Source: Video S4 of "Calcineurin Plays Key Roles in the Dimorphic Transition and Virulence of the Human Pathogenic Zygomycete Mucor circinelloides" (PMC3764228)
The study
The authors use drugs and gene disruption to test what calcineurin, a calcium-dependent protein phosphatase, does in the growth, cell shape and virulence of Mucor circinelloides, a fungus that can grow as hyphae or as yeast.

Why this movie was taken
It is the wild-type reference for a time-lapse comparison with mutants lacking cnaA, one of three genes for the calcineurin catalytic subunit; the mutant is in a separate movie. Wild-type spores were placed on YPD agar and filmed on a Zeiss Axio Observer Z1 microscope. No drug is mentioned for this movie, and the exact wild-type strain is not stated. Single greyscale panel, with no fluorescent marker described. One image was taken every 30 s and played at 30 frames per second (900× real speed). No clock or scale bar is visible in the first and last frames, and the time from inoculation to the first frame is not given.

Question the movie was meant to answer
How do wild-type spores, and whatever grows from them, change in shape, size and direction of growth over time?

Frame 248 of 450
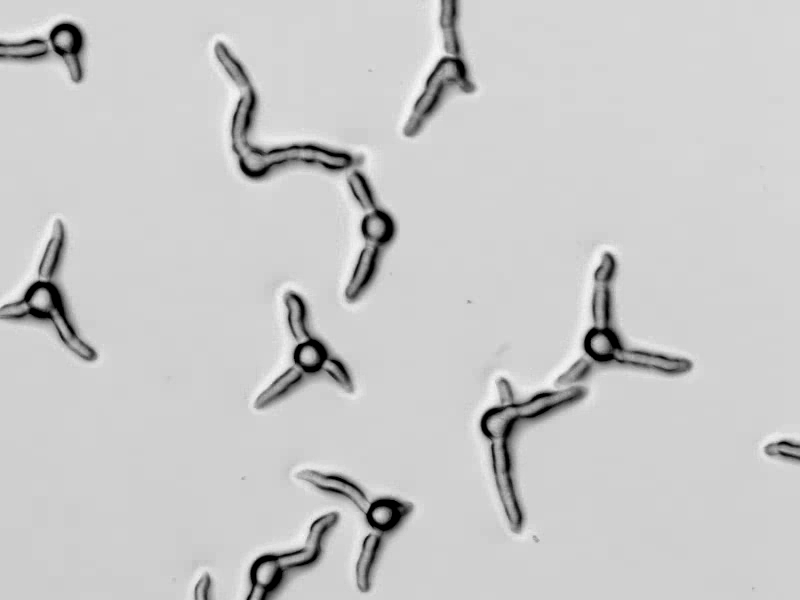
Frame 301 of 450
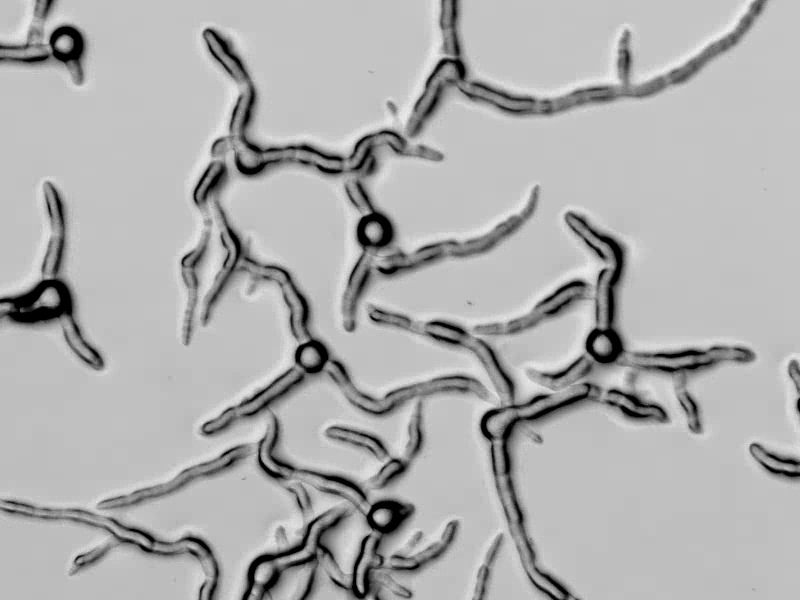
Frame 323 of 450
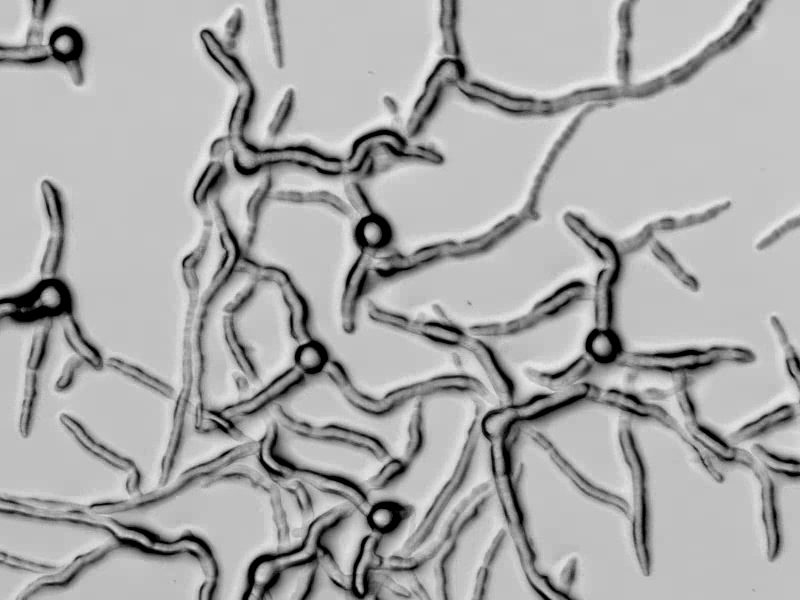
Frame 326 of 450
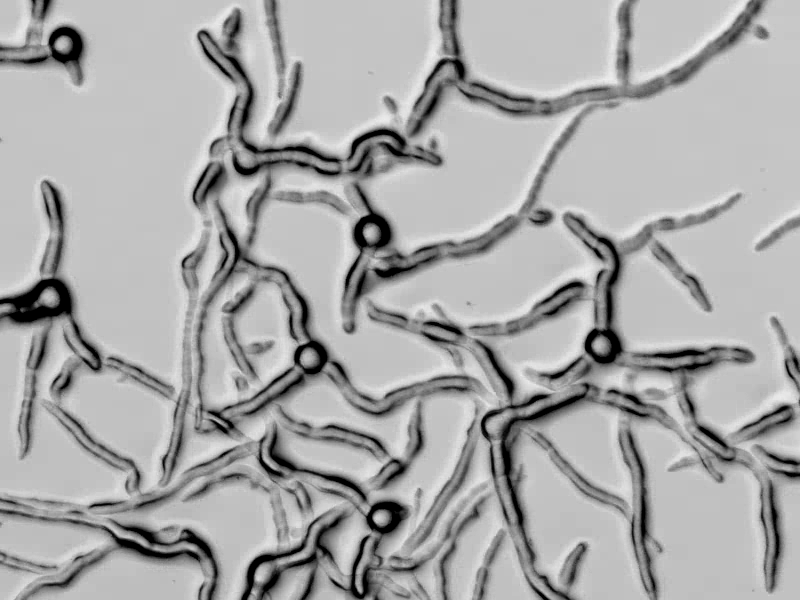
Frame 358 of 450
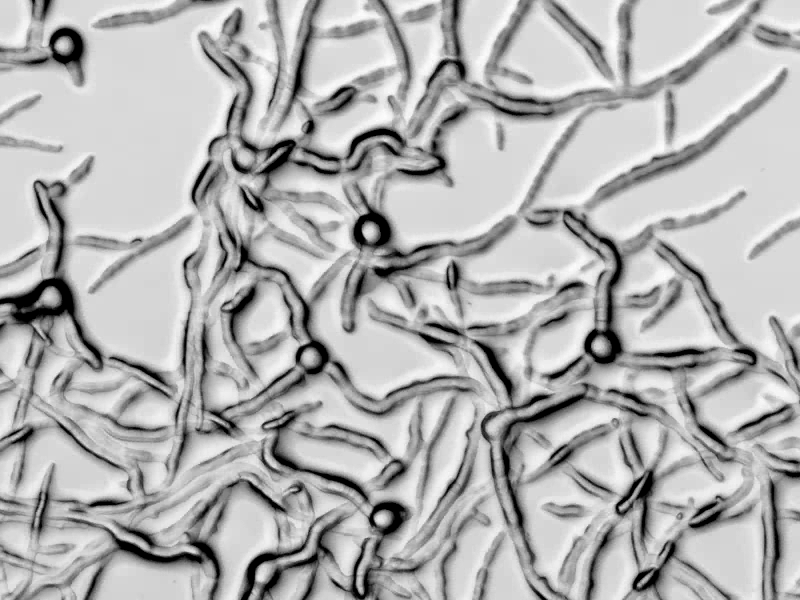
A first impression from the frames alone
First-generation germ tubes seem nearly determinate, with a population-wide handover to second-generation tips. Seen: many first tubes stop within roughly the same part of the movie (about frames 231 to 300) after only a few spore diameters, and several stay still to the end or until overgrown. Later outgrowths from the same spores run much longer and faster. Some stop with open agar ahead, so contact alone does not explain it. Inference: primary tubes may have a limited programme, or a physiological switch may move polarity to new sites. This is broader than pairwise tip competition, because it would predict arrest at a characteristic length or age across the population. The long downward tube of the lower-right germling is an apparent exception to measure.

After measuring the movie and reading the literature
Many first fungal shoots stop; others restart
In a film of a mould sprouting on agar, 10 of 20 first shoots stopped or almost stopped in open space, but at very different lengths, while other first shoots kept going or sped up after a slow spell and later branches stopped too, so there is no sign of a built-in length limit, and why the shoots stop is not shown.

A Mucor spore swells and then puts out germ tubes, usually two or three. The first reader saw many first tubes stop early while later ones ran on, and suggested a limited programme with a handover.

The stopping is real but partial. Of 20 primary tubes in the wild-type film, 10 stop or nearly stop with open agar ahead. The eight longer ones keep sharp tips, so they have not simply left focus. Several still creep. Four others do not end in this way: one never stops before leaving view and three crawl and then speed up severalfold. The rest meet neighbours or cannot be classified.

The programme idea fails. Stopping lengths run from half to four spore diameters and ages vary about as much. Later branches stop as well. In Video S1, two of four primary tubes pause for tens of minutes and restart at or beside the tip, and one stays stopped. One mutant tube also stays stopped.

I then tested the explanation I favoured, that growth is shared among tips of one undivided cell. Six of ten stops coincide with a sister tip gaining speed, but so do four to six when tips from other germlings are used instead. An earlier version looked better, eight of ten, because it counted hyphae joining as growth; it was not significant either. Individual cases are suggestive: the central lower tube slows as its side branch starts, and in the middle germling the youngest tube stops while its older sisters speed up. The left germling shows no visible winner, though one tube is off-frame. I keep competition among tips as the likeliest account, at about 0.4, on those cases and on general knowledge. Supply of vesicles, cytoplasm or pressure was not measured.

A shared time signal in the field is the main rival: seven of ten stops fall within ten minutes. Three came earlier, and other tips speed up in the same minutes, so it is not a general halt. Later hyphae tend to look fainter, which may mean growth into the agar, but values overlap.

The source paper says only that wild-type tubes grow in one direction without splitting. Its Figure 10 shows stills without tracking, and the other figures opened show spores, plates or a scheme. The nearest paper opened shows new branching behind injured tips in Aspergillus. What is left as new is a count of spontaneous stops and restarts in young Mucor, which is modest. Ablating a sister tip, with a vesicle marker, would test the cause.

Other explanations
1) Fixed length or age programme of primary tubes: about 0.04. For: 10 of 20 stop. Against: wide lengths and ages, 4 of 20 primaries clearly not ending (G2, E1, E3, G1), later branches stop, 2 of 4 S1 tubes restart. 2) Shared time signal in the field (crowding, oxygen, nutrients, drying, common stage): about 0.25. For: 7 of 10 arrests within 20 frames (10 min), S1 pauses at ~250, and the chance-level pairing test. Against: 3 of 10 earlier; E1, E3, G2, G3, C3 speed up in the same window; one field. 3) Shift from surface growth to growth within agar: about 0.12. For: later hyphae look fainter at frame 292 (B3 0.51, C3 0.46, G3 0.49 versus A1 0.67, F1 0.63, F2 0.69). Against: C1 0.48, B2 0.54, J1 0.47 overlap; no z data. 4) Contact or avoidance: fits B1, A2, F3, perhaps H1, not the 10 open-space stops; about 0.05. 5) Focus, drift or splice artefact: about 0.03. 6) Light, drying or other damage to single tips: not tested; about 0.1.

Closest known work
Nearest opened: PMC5519613 (passages), Aspergillus niger; laser damage to the apical compartment raises branching in compartment 2 from 30% to 93% in 4 h, and some cut hyphae stop. Same: a stopped tip with new growth from behind. Differs: injury, septate fungus. PMC5133687 (passages), Neurospora: germ tubes lack a visible Spitzenkörper and differ from mature hyphae; no abandoned first tubes in the passages read. PMC6158513 (passages), Rhizopus delemar germination; no tip tracking in those passages. PMC3116813 (passages), earlier M. circinelloides germination videos; no arrest in those passages. PMC12069525: abstract opening only. Left as new: counts of spontaneous stops and restarts of Mucor primary tubes. Ten searches do not show absence from print; older work on tip competition may be outside this collection.

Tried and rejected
Characteristic length or age: rejected. Sister-tip pairing test, first version: 8 of 10 versus 6.0 by chance, p 0.125; it let a frame where two hyphae joined count as growth (e.g. E1 gain 5.01), so I removed jumps over 12 px and reran with three windows: 6 of 10, not significant. The removal also drops F4 in two windows. Apparent restarts of F1 and F2 at 328-342: other hyphae reach those tips first, not counted. E2 tip at 308-320: crossing hyphae. B2 automatic arrest at 413 was overgrowth, corrected to 264. F3's negative speed in a check is a path artefact. S5 kymographs of the UL and middle tubes missed their axis, so only still frames used. Clock clustering excluding C1 and stubs (SD 8 frames) is post hoc and not used as evidence of synchrony. Conserved total growth per germling not claimed.

